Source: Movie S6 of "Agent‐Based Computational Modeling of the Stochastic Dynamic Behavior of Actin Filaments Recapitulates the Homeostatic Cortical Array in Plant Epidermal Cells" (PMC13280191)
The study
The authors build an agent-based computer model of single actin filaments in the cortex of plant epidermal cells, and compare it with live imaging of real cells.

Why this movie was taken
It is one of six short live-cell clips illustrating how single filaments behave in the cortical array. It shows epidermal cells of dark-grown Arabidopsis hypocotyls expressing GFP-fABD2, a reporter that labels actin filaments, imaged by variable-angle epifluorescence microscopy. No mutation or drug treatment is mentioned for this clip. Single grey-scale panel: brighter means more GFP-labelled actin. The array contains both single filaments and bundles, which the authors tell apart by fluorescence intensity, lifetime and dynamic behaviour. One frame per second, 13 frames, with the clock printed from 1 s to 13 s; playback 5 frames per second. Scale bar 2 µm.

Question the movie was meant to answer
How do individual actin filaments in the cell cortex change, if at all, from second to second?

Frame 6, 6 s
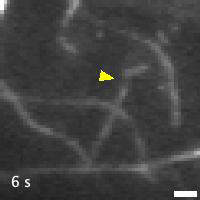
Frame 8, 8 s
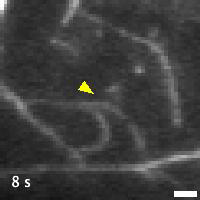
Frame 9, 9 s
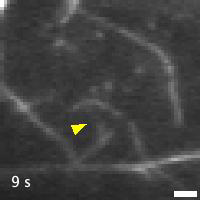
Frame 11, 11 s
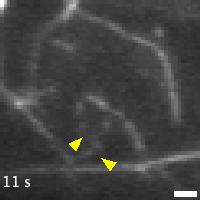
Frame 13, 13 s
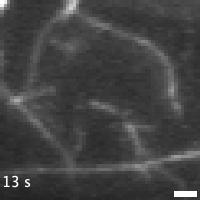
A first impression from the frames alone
A gap in the link opens, closes, and is followed by a kink near the same place. Seen: at 8 s the link's two halves look slightly offset, and at 9 s a dark gap of roughly 1 µm separates them. At 10 s the line is continuous again. By 12 to 13 s it kinks and is only faintly joined, within about 1 µm of the earlier gap. The notes do not mention the 9 s gap. Inference: two filament ends may have annealed, an event reported in plant cortical arrays, and the joint later failed. Alternatively the link is two overlapping filaments with a weak overlap, or the stretch dipped out of the illuminated layer. This matters for the whole reading, because a gap that closes within a second shows that darkness over about 1 µm is not by itself proof of severing.

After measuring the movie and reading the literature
A persistent weak joint, not a one-second gap
In this single event, the spot said to break and heal within a second was dimmer than nearly all normal filament in all 11 frames measured and did not measurably close from 9 to 10 s, so it is better described as a lasting weak point, perhaps where two actin filaments meet.

The first reader saw a thin actin line, joining an arched filament to a bundle, break at 9 s, become continuous at 10 s, and kink at the same place by 12-13 s, and suggested that two ends annealed. This is one link in one cell.

The interruption is real. The halves are offset at 8 s and separated by a dim gap at 9 s. Movie S3 is the same field mirrored, on the same clock (Figure 1C and 1F), and its separate encoding shows the same spot. It is not an independent repeat.

The timing is not as described. Nothing measurable closes between 9 and 10 s (42-45% of the flanks, then 38-41%). The gap at 9 s stays above background, though blur from the ends may help, and is nearer 0.5 than 1 um. The site is weak in 11 of 11 frames from 3 to 13 s, always below the 10th percentile of 35 stretches of intact filament from the same movie. It is brightest at 11 s and weaker at 12 s; how much depends on the measuring axis, and on the free path 11 s is still only 61%.

Whether two filaments meet here cannot be tested with these files. One test went against a lasting joint: the weak point moves between 3.3 and 4.8 um from the bundle. I still prefer two filaments in loose contact, because of the offset halves and because S3 later shows the pieces lying together and thickening, like known bundling. A single filament dipping from the illuminated layer, or a thinly labelled stretch, remains possible. Severing then annealing is least supported among the biological readings.

The reader's wider caution, that one dark frame does not prove a cut, gets some support. The authors' three marked severing sites measure 32, 50 and 35% in their first frame, overlapping this link. A different, growing filament has a dim stretch at 8 s that fills by 9-10 s (34, 70, 91%), although gradual brightening of a young filament would explain that. This is one control stretch in 35, so no rate follows.

The source paper does not discuss this event. Joining of severed ends is known in these cells, about 3% of new barbed ends in untreated tissue (PMC4458898). What would be new, a reversible contact, rests on one event without a test. By eye, four other movies (S2 and S5 in part) gave no clear second example. Faster imaging at two depths over many junctions would decide it.

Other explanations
1. One continuous filament that dips out of the illuminated layer or moves during exposure: about 25%. For: signal above background at 9 s; the array moves as the transverse line detaches at 8-9 s. Against: neighbours keep 0.48-0.72 at 9 s, so no whole-field defocus; weak through all 11 frames. Not excluded.
2. Severing, annealing, re-breaking: about 10%. For: brighter at 11 s; annealing is known in these cells. Against: weak before 8 s, no closing at 10 s, weaker again at 12 s; about 3% of new barbed ends anneal or regrow in untreated cells (PMC4458898).
3. Uneven or late GFP-fABD2 labelling, or a young thin stretch: about 10%. For: another, growing filament has a dim stretch at 8 s (0.34) that fills to 0.70 at 9 s and 0.91 at 10 s, in both encodings. Against: the 8 s offset and 12 s kink.
4. Noise or compression: about 5% for the dim spot; noise is enough to explain the apparent 9-to-10 s closing.

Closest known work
Nearest opened: PMC4458898 (passages), Arabidopsis epidermal cells, single filaments tracked by variable-angle microscopy, scoring annealing or regrowth of severed ends (about 3% of new barbed ends untreated; annealing raised in capping protein knockdown and by elf26 or chitin). Same: end joining in this array. Left as new: only a possible reversible contact, n = 1 and undemonstrated.
PMC3426786 (passage): fragments rejoin by end-joining and bundle by catch and zipper, like S3 after 13 s.
PMC8910749 (passages): annealing and capping protein in immunity.
PMC9252579: not opened, abstract only.
Staiger et al. 2009: not found openly, not read.

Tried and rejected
Minimax-path bottleneck: a single lowest pixel, too noisy to rank 9 s against 10 s, with few background samples. Strip test on hand-set axes: kept, but it lacked an intact-filament control and its 7, 11 and 12 s values depend on the axis (0.63, 0.78, 0.03 against 0.53, 0.61, 0.33 on free paths); the matched test was then run. Path-distance tracking failed to show a fixed joint. Sharpness per frame is contaminated by arrowheads.

